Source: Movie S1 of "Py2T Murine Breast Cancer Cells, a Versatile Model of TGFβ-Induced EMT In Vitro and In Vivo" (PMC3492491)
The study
The authors derived a cell line, Py2T, from a breast tumour of an MMTV-PyMT transgenic mouse. They test how the cells respond to growth factors such as TGFβ, in culture and after transplantation into mice, including how they migrate and invade.

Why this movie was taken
It is the untreated (no TGFβ) half of a scratch wound assay; a companion movie shows cells pre-treated with TGFβ for 13 days. Cells were grown to a confluent monolayer in a 24-well plate, kept overnight in starving medium (2% FBS in the methods), scratched, and filmed in an IncuCyte live imaging instrument. There is no fluorescent marker. Single panel: a fixed mask marks the initial gap at 0 h, with the area outside it darkened at left and right and the original gap bright in the middle. Scale bar 200 µm. The printed clock runs from day 0, 0:00 to day 1, 0:00; the frame interval is not stated. The caption's "for 13 days" does not fit this clock and probably refers to the companion's pre-treatment.

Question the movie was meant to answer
How do untreated Py2T cells behave at a scratch wound, and does the gap change over time?

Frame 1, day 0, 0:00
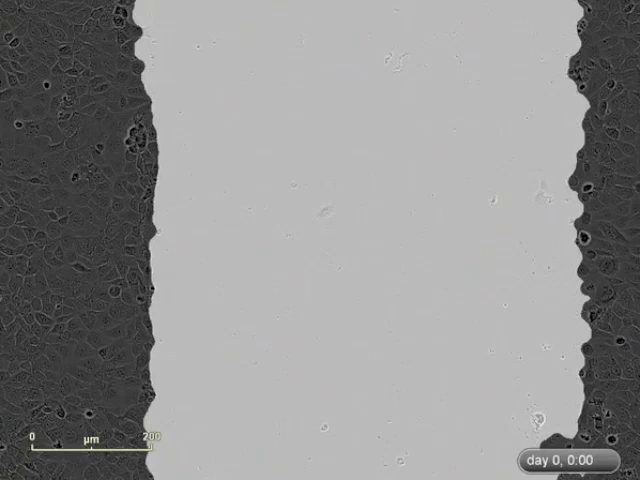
Py2T cells, derived from an MMTV-PyMT mouse breast tumour, have formed a confluent epithelial sheet that has just been cut in two. Away from the wound the cells are polygonal and tightly packed, with continuous phase-contrast borders, the cobblestone arrangement expected of epithelial cells held together by cell-cell junctions, which in such cells are typically built on E-cadherin; no marker shows the junctions here. A few rounded, refractile cells sit in or on the sheet and could be mitotic, dying or loosely attached.

In other epithelia, a scratch frees cells from their neighbours on one side. Rac- and Arp2/3-driven lamellipodia then extend over the bare substrate, and the edge cells pull followers through their junctions, so the sheet advances as a unit. The assay asks how Py2T cells do this without TGFβ, before any induced epithelial-mesenchymal transition. Low serum should limit division's contribution, but at 2% FBS it need not abolish it.

At this moment the response has not visibly begun. The gap is roughly 700 µm wide and nearly cell-free, with scattered remnants. Both margins are abrupt, the cells there look compact or clumped, probably from scraping, and I see no broad lamellipodia. The mask follows this starting edge, so cells beyond it later will mark net advance.

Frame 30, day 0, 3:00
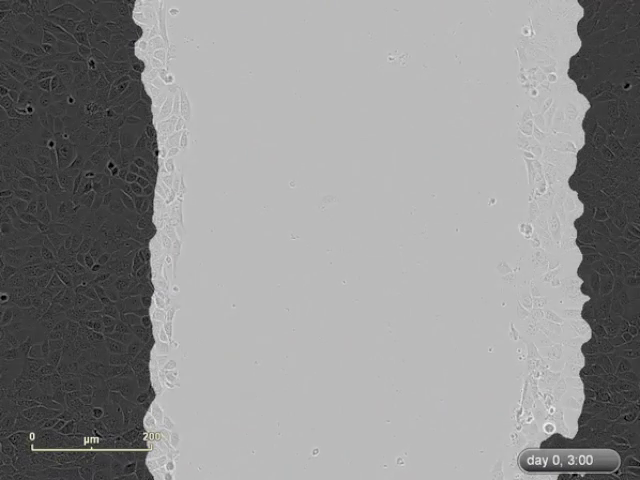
Both edges of the Py2T sheet have begun migrating into the gap, and untreated cells need no TGFβ to do so. The slow start is short: the gap narrows by only about 10 µm in the first 30 min, then by roughly 45-55 µm/h. The more ragged front crosses its original edge between 0:30 and 1:00, the other mostly between 1:00 and 1:30. That lag fits recovery from scraping, adhesion to bare substrate and polarisation. A compact clump at one margin also loosens and flattens, so some early gain is probably spreading.

By 3:00 one edge has advanced about 50 µm and the opposite, ragged edge about 100 µm, narrowing the gap to roughly 560 µm. On the faster side, cells first cross singly or in small groups at 1:00-1:30, and a few still lie slightly ahead at 3:00, so cohesion starts looser there, or some are scratch survivors. Cells behind both fronts are largely contiguous by 3:00, with no clearing opening, consistent with collective movement through retained or re-formed junctions.

Advance this fast points to migration and spreading. Rounded pairs appear briefly within the sheet and could be dividing, but division alone could hardly move the edges this far.

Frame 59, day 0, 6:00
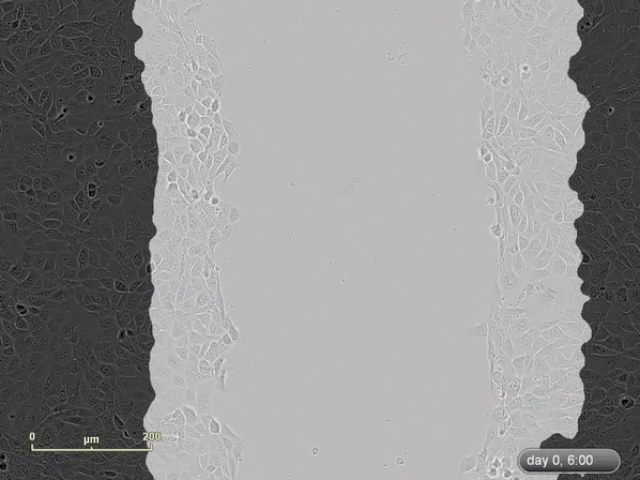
The Py2T sheet is now in sustained collective migration, past the slow first half hour. Between 3:00 and 6:00 one front gains about 80 µm and the opposite front about 65 µm, roughly 20-25 µm/h each, narrowing the gap to about 420-430 µm. The front that lagged is now slightly faster, and the cells seen ahead of the other have joined a nearly continuous margin, which weakens my suggestion of looser cohesion there.

Rows of cells follow the fronts with shared borders and no obvious tears, so junctions probably transmit pull while followers crawl too. The margins are uneven: some cells point tapered or spread processes into the gap, probably actin-driven protrusions, while others stretch along the edge, perhaps under tension. Near one front, a group with brighter borders looks compact, possibly contracted or crowded.

A rounded doublet in the sheet at 6:00 suggests division, but too few appear to explain this advance.

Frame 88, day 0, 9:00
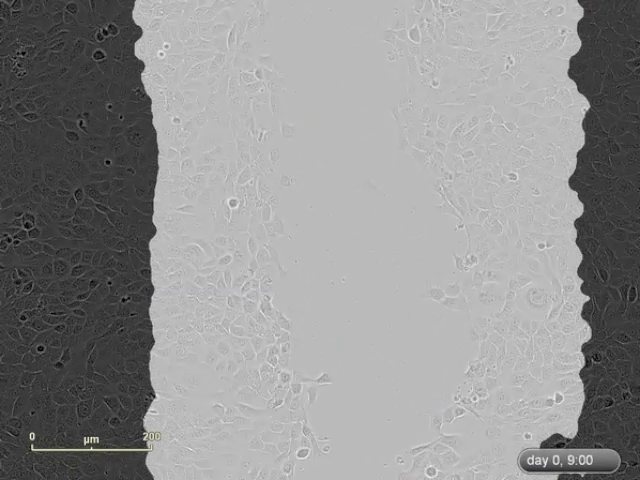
The Py2T sheet is still closing the wound by collective migration, now at locally different speeds. One front gains about 90 µm on average, roughly 30 µm/h, and up to 150 µm at the end where leader-like cells project. The opposite front gains about 90-130 µm toward the other end, only 60-75 µm along its middle and 10-50 µm in a short stretch beyond that, leaving a concave bay. The gap is now roughly 140-300 µm wide.

In the slowest stretch, narrow cells lie along the margin beside refractile clumps. They may be held by tension or by poorly attached cells, but phase contrast cannot separate these. Elsewhere the edge pushes out leader-like cells, including a fan-shaped cell tethered to the sheet by a thin tail and a small cluster still touching it, probably driven by lamellipodia.

The bright-bordered group seen at 6:00 has flattened, so its compaction was temporary. Well behind the original edge, cells also move toward the gap at about 15-20 µm/h and no tears open, which suggests that followers crawl too, probably coordinated by pull through junctions. Rounded doublets suggest some division continues.

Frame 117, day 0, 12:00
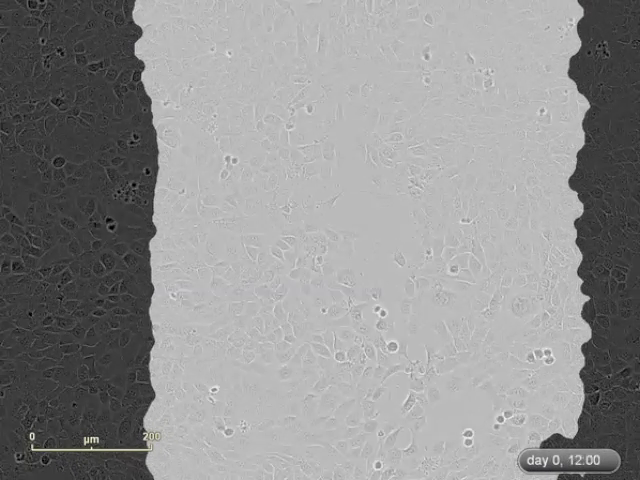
The two Py2T fronts have met along most of the wound, and the cells are rejoining into one sheet. Contact comes first at the end opposite the projecting leaders, where a bridge forms by 10:30. The fronts touch at the far tip of the leader end by about 11:00, but most of that third joins only between 11:30 and 12:00. The concave bay lags and remains a cell-poor pocket roughly 100-130 µm wide. The gap as a whole narrows by about 65-70 µm/h from 9:00 to 10:30, faster than before, so migration does not slow before contact.

Cohesion loosens repeatedly but briefly. A leader separates by 9:30, two compact cells lie free ahead of the sheet at 10:00, and several other cells cross the remaining gap singly between 10:00 and 11:30; all are then taken into the advancing sheet. The movement is therefore mainly collective with some single-cell scouting.

Where the fronts met, cells spread side by side without an obvious ridge, consistent with contact inhibition of locomotion and perhaps new junctions, though phase contrast cannot show junction assembly. A smooth patch near the meeting zone could be thin, spread cells or another small opening.

Rounded doublets and groups are now more numerous in the repopulated area. Probably some are dividing, perhaps favoured by lower crowding and stretch, but some could be dying or loosely attached.

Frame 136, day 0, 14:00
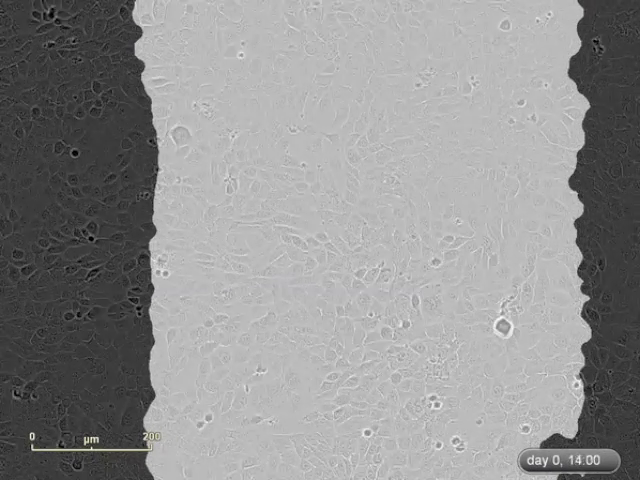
The untreated Py2T cells have finished closing the wound and now form one continuous sheet. The last pocket shrinks by 12:30, is nearly gone at 13:00 and is filled by 13:30. At roughly 60 µm/h or more between its sides, this closure shows no slowing of the fronts before contact. The smooth patch near the meeting zone also gains cell outlines, but whether it was open or covered by thin cells remains unclear.

In the former gap, cells now touch on all sides and many look polygonal, while others still lie stretched along the migration direction. Cells behind both former fronts keep drifting toward the meeting zone, at roughly 15-20 µm/h or more, so contact has ended the gap but not the flow of the sheet. No ridge forms, consistent with contact inhibition among the cells that met.

One very large flat cell, perhaps polyploid, rounds up by 12:30, is a sphere about 35 µm across at 13:00-13:30, and is angular with fragments beside it at 14:00. This could be a failed mitosis or death; no daughters are visible. Several earlier rounded cells have flattened or disappeared, so some were probably dividing, but a small refractile pair persisting past 13:00 could be dying.

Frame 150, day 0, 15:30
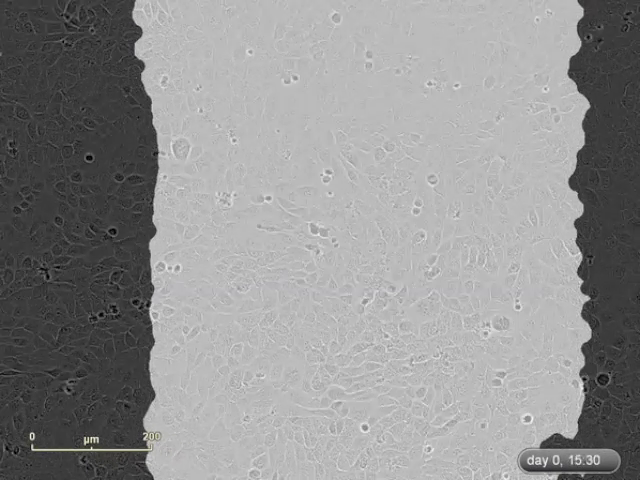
The untreated Py2T sheet stays closed and is turning over its cells while still flowing. Cells on both sides continue to drift toward the meeting zone, roughly 10-20 µm/h on the faster side and 5-10 on the other, slower than during closure. No gap reopens and no ridge builds where the fronts met, which fits sustained contact inhibition; shape change or cell loss must take up the incoming cells. In part of the former gap, cells remain elongated along the old migration direction, which this continuing flow may help maintain.

The very large rounded cell loses its bright rim between 14:30 and 15:00, and by 15:30 it is a flat, granular cell about 30 µm across, with small refractile bodies beside it. Re-spreading without clear daughters favours a failed mitosis, such as mitotic slippage or failed cytokinesis, over immediate death, though phase contrast cannot show its nuclei.

Rounded doublets are more numerous across the repopulated area by 15:30, many probably finishing division, so 2% FBS has probably not stopped proliferation. Behind one original edge, a short row of rounded cells breaks into irregular fragments between 15:00 and 15:30, probably apoptosis, so some cells are also being lost.

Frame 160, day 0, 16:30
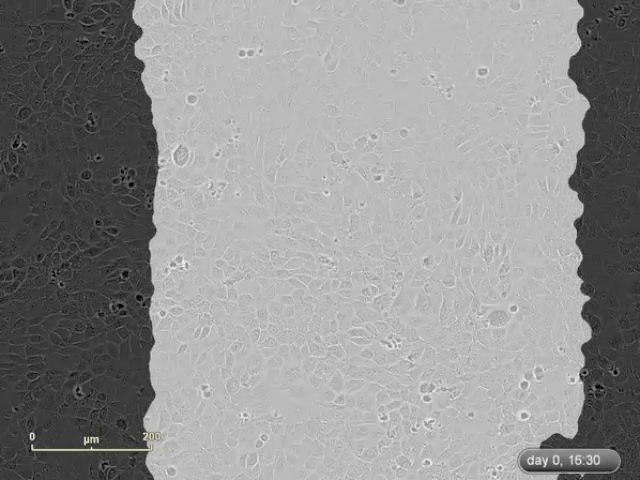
The closed Py2T sheet is replacing and losing cells while cells on both sides still drift toward the meeting zone, at roughly 10-15 µm/h. No gap reopens, and no ridge forms at the meeting zone. Parts of the lower meeting area look more cobblestone-like, as some cells stretched along the migration direction become polygonal. This fits tension evening out through regained contacts, though many groups remain elongated.

Several rounded doublets flatten back into the sheet by 16:00-16:30, as expected of daughters re-spreading after mitosis. One sphere at 16:00 is a doublet by 16:30, probably dividing, although a small body beside it leaves blebbing possible.

Other rounded cells meet a different end. A trio just inside one original margin becomes a rounded cell ringed by refractile bodies at 16:00, then an irregular cluster, probably apoptosis. New fragment clusters also appear elsewhere. Rounded groups therefore overestimate division. The very large cell flattens further to about 35-40 µm, still without visible daughters, strengthening the case for failed mitosis.

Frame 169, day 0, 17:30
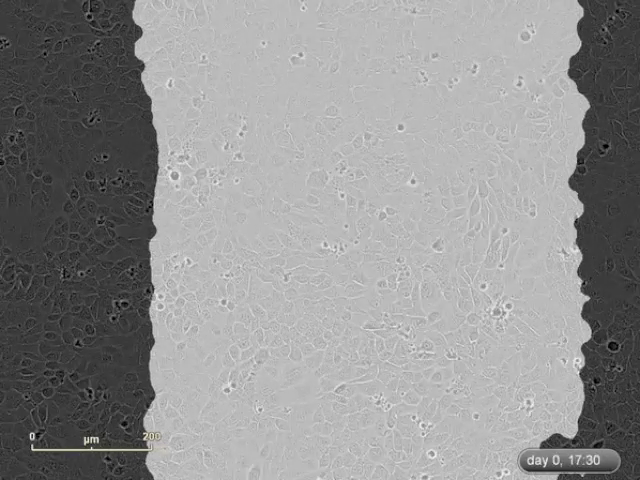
The closed Py2T sheet keeps removing cells without reopening, and the very large cell now dies. Flat and about 40 µm wide at 16:30, it contracts to a granular, bright-rimmed body of about 30-35 µm by 17:00, then to a core of about 20 µm ringed by refractile blebs at 17:30. This points to apoptosis, probably caspase-driven actomyosin contraction and blebbing. My reading of failed mitosis over immediate death needs amending: death after mitotic slippage fits, but so does a dying cell that briefly re-spread.

Neighbours point thin borders or processes at the dying cell and leave no hole. In other epithelia, neighbours extrude apoptotic cells this way, but phase contrast cannot show whether this one is being expelled.

A second large oval cell, just inside the opposite original edge, also breaks into refractile bodies by 17:00. Meanwhile, several rounded pairs are no longer visible by 17:00, probably as daughters re-spread, though detachment is possible.

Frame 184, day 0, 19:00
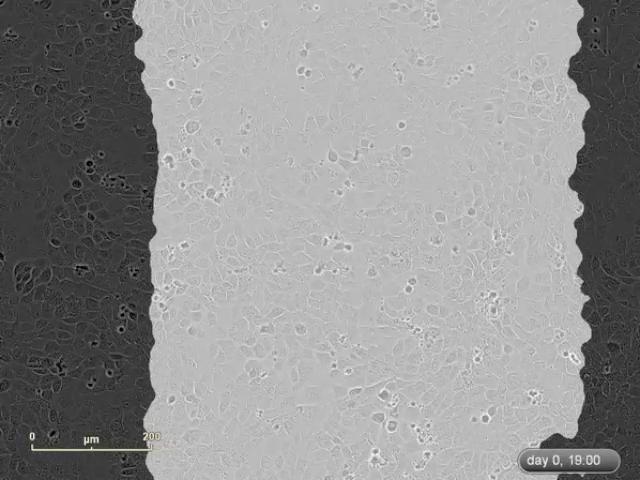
The Py2T sheet stays closed as its cells keep relaxing and turning over. Spindle-shaped cells between the meeting zone and one original edge are still fanned out at 18:00, but by 19:00 most have given way to polygonal, sometimes rounder cells. They lie mostly along the wound rather than across it, so they are not simply the alignment left by migration; compression between the converging sides, or cells once stretched along the margin, could orient them this way. Their rounding about 5 h after closure probably means that tension is evening out. On the opposite side, cells still drift toward the meeting zone at about 10-15 µm/h.

The very large cell is now a cluster of refractile bodies, supporting apoptosis. Its debris persists for 1.5 h without a hole, so clearance is slow; whether it lies on the sheet or is being engulfed is unclear. A bright rounded cell near the meeting zone at 18:00 becomes a chain of bodies by 18:30, probably another death. New spheres and pairs at 19:00 may be dividing.

Well behind one original edge, a group of curved cells sharpens into a compact nest about 60 µm wide, probably from local contraction or crowding, as in the transient group at 6:00. The nest is itself carried toward the former wound.

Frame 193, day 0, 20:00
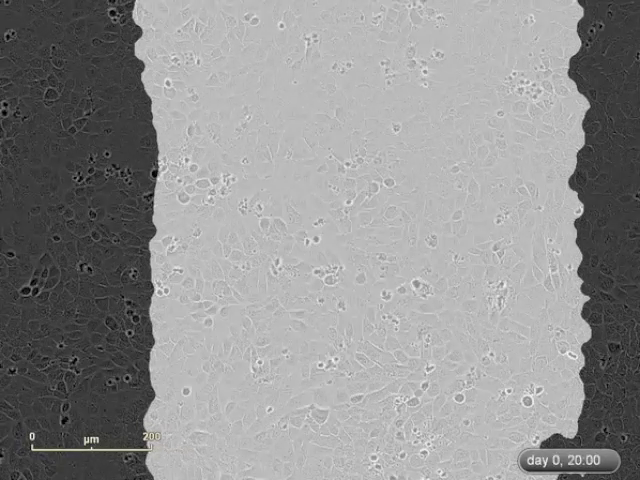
The Py2T sheet remains closed, and cell loss and local shape change continue inside it, with one side still drifting toward the former wound at about 10-15 µm/h. The compact nest well behind that original edge has changed most. By 19:30 its curved cells draw together and rounded bodies appear at one end, and by 20:00 it is a teardrop holding several small, rounded cells, with a thin curved border along one side. Local contraction or crowding still fits, but the rounding raises the possibility of extrusion, early death or one cell enclosing others; phase contrast cannot separate these. Unlike the group at 6:00, it has not relaxed.

Near the opposite original edge, a large rounded cell seen at 19:00 is replaced by 20:00 with refractile bodies spread over about 60 µm, probably apoptosis. Older debris persists, so clearance stays slow. Several spheres are gone by 20:00 while others appear, consistent with ongoing division.

Spindle-shaped cells are prominent in the lower meeting area, where they still point across the wound, so alignment along the migration direction outlasts closure there by more than 6 h. Cells probably still move locally within the sheet.

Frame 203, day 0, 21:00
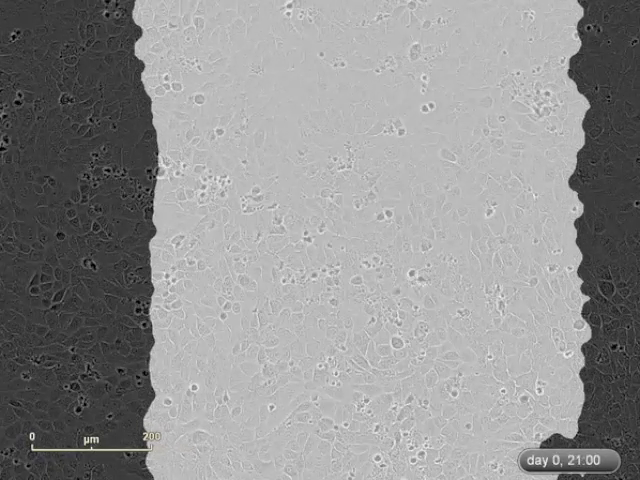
The closed Py2T sheet keeps turning over while one side drifts toward the former wound at about 10-15 µm/h, and the compact nest behind that original edge now relaxes. Its small rounded cells spread by 20:30 into a fan, and by 21:00 they form a group of about six bright-bordered, polygonal cells, still some 60-70 µm across. The recovery points to temporary contraction or crowding, or to daughters re-spreading after division. It weakens the extrusion, early death and cell-in-cell readings I raised at 20:00.

Just inside the same original edge, further along the wound, a different group does not recover. Its oval cells, already beside debris, give way to bright rounded bodies by 20:30 and a cluster of small refractile bodies by 21:00, probably apoptosis. Together, the two groups show that rounding alone does not predict death.

Older debris persists on the opposite side, so clearance remains slow. New bright pairs near the meeting zone probably reflect continued division, and no hole opens despite the losses. Inflow from the flank and spreading of neighbours could both keep the sheet continuous.

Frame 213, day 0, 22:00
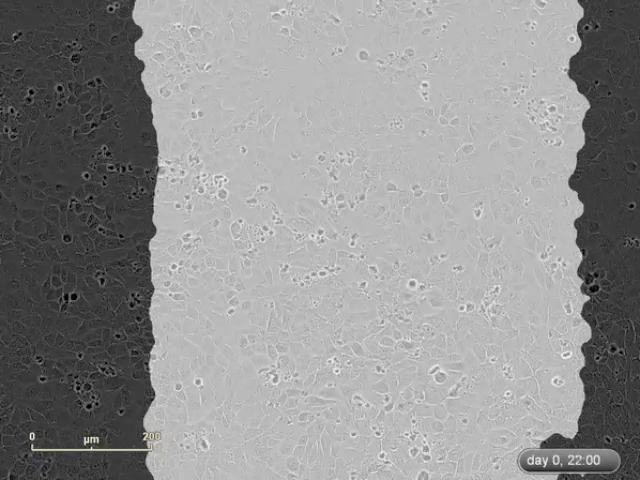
The closed Py2T sheet keeps turning over, with a slow drift toward the former wound from one side, and the nest behind that original edge now loses its identity. Most of its cells spread until their borders merge with the sheet, which supports temporary contraction or crowding. One narrow cell in it instead condenses by 21:30, and a compact rounded pair lies at that site by 22:00. The pair could be a division or an early death; its fate would decide.

Just behind the opposite original edge, a large oval cell about 40 µm long contracts by 21:30, and a dense, irregular clump about 30 µm wide sits there at 22:00, probably apoptosis. Older debris persists, so clearance stays slow.

Bright pairs near the meeting zone at 21:00 are gone by 22:00, probably as daughters re-spread. In the lower meeting area, polygonal and spindle cells are mixed at both times, so alignment there shows no clear further fading, and no hole opens.

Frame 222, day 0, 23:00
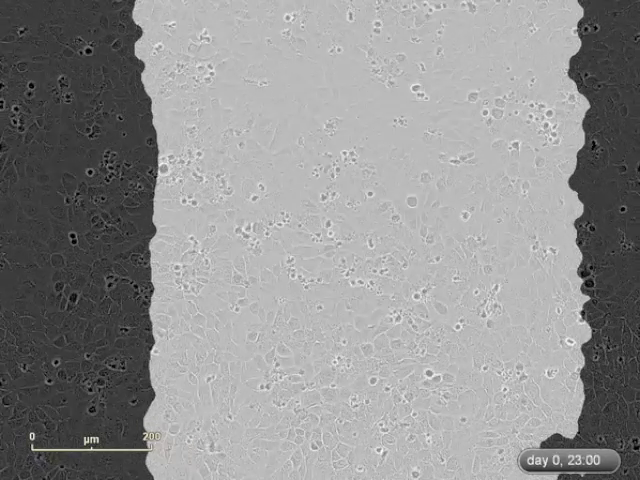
The closed Py2T sheet still divides and loses cells in parallel, with no reopened gap and about 10 µm/h of drift from one side toward the former wound. Well behind that original edge, a sphere present since about 21:00 becomes a tight doublet by 22:30 and still is one at 23:00, possibly a finishing division. At the nest site, the rounded pair whose fate I left open at 22:00 is replaced by one dense cell among narrow, spreading cells by 22:30-23:00. That fits a pair partly re-spreading, but half-hourly images do not show which cell is which, so division and early death both remain possible.

Inside the former gap, roughly 140 µm from that edge, a large bright-bordered cell beside old debris shrinks to a compact body by 22:30 and a cluster of refractile bodies by 23:00, probably apoptosis. Its neighbours leave no sharp-edged clearing, so they probably spread to cover the loss.

Two spheres nearer the lower end of that edge are no longer round by 23:00, probably re-spreading. Polygonal borders are more evident in the lower meeting area, though some cells stay elongated, while persistent debris still indicates slow clearance.

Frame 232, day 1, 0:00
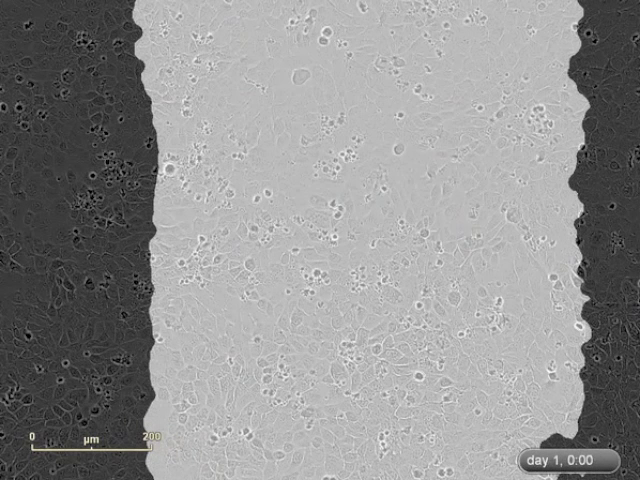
The untreated Py2T sheet ends the day closed, still turning over cells and still drifting toward the former wound from one side at about 10 µm/h. At the former nest site, narrow cells form a small fan by 23:30 and lie flatter at 24 h, which leans toward re-spreading rather than death, though the pair's own fate cannot be traced. The doublet nearby is a single sphere by 23:30 and two smaller, duller bodies at 24 h, so my division reading there is now uncertain.

Cells are still dying too. Well behind that original edge, oval cells beside debris give way to a dense cluster of refractile bodies, probably apoptosis. Just inside the opposite edge, the debris first seen at 20:00 has only gathered into a cluster about 50 µm wide, so it shows slow clearance rather than a clear new death.

No hole opens. The sharper last frame shows flat cells with thin borders across a part of the meeting zone that looked blank at 23:00, so thin cells still cover it; its clearer borders need not mean stronger junctions.

Overall, Py2T cells without TGFβ closed a roughly 700 µm wound in about 13.5 h by largely cohesive migration and kept it closed. Division probably helped replace lost cells.

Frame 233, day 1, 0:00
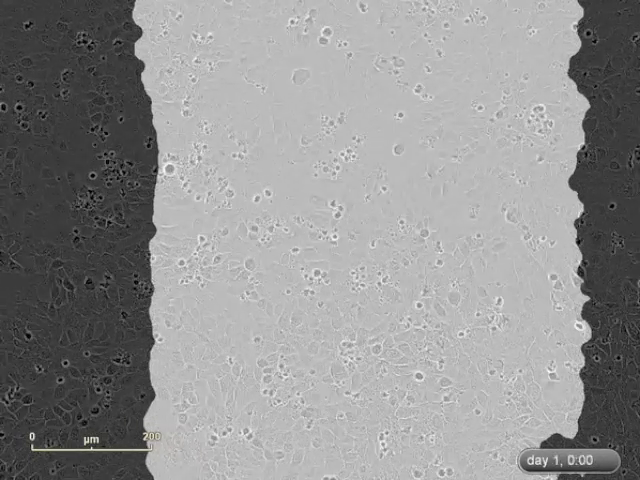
The Py2T sheet does not change here: the clock still reads 24 h, and every sphere, doublet and debris cluster I can follow keeps its place and shape, so this is almost certainly the same moment held on screen. No migration, division or death can be read from it. Cell borders look fainter only because the image is softer, which does not mean junctions are loosening and supports my caution about the clearer borders in the previous frame.

The sheet's final state therefore stands: closed, with no reopened gap, and carrying uncleared clusters that are probably apoptotic debris. The fates of the remaining rounded cells stay open, including the two duller bodies where I had first read a division. Whether division fully balanced cell loss also remains unknown, since covering the gaps by spreading would keep the sheet closed too.

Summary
Py2T cells close the wound as a largely cohesive epithelial sheet. A scratch frees the edge cells on one side; in other epithelia, Rac- and Arp2/3-driven lamellipodia then pull them forward while junctions link them to crawling followers. Here the gap starts about 700 µm wide at 0:00. After a slow first 30 min, both fronts advance, leaving about 560 µm at 3:00, 420-430 µm at 6:00 and 140-300 µm at 9:00. Leader-like cells project, and several cells cross the last gap singly before being taken in, but followers keep shared borders and no tears open. The fronts first meet by 10:30, at the end opposite the leading projections, and the last pocket fills by 13:30. No ridge forms, consistent with contact inhibition. Afterwards the sheet stays closed but not still: cells on one side keep drifting toward the former wound at about 10-15 µm/h, and more weakly on the other. Elongated cells become polygonal in patches, rounded pairs probably divide, and others break into refractile bodies, probably by apoptosis. This debris accumulates through 24:00 without holes, so spreading neighbours and inflow probably cover losses.

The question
Untreated Py2T cells migrate into the wound collectively, and the gap does change: it closes completely by about 13.5 h and stays closed to 24 h. The movie answers this clearly for this field. The frames at 0:00, 3:00, 6:00 and 9:00 show progressive narrowing, 12:00 shows the fronts joined except for a pocket, and 13:30-14:00 shows closure. The mechanism is answered only partly. Speed and continuous borders favour migration and spreading, but division is not blocked and junctions and protrusions are unlabelled. In the TGFβ companion, elongated cells enter more separately and bare areas remain after 12 h, but one field of each gives no variability between wells.

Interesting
1. Probable cell death accumulates after closure: compact phase-dark bodies in the former gap rise about fivefold from 14:00 to 24:00, and about 1.5-fold outside it, while the sparser TGFβ companion shows little change. Crowding, low serum or slow clearance could explain this. I am confident that debris accumulates, less so that the death rate rises, since some bodies are dividing cells. Caspase-3/7 and membrane-integrity dyes, across serum levels and densities and in unwounded wells, would test it.

2. A very large cell rounds by 13:00, re-spreads by 15:30 without visible daughters, then fragments by 17:30-19:00. Death after mitotic slippage in a polyploid cell is possible, but one example makes this a guess. H2B-GFP imaging with a caspase reporter and DNA content measurement would test it.

3. Migration speeds up before contact and outlasts it: the gap narrows by about 45 µm/h from 3:00 to 6:00, 60 from 6:00 to 9:00 and 65-70 from 9:00 to 10:30, and inflow continues for 10 h after closure without a ridge. Rising follower traction, slow decay of polarity or room left by dying cells could contribute. I am fairly sure of the speeds, unsure of the cause. Edge tracking in replicate wells, nuclear tracking with traction microscopy, and caspase inhibition would test it.

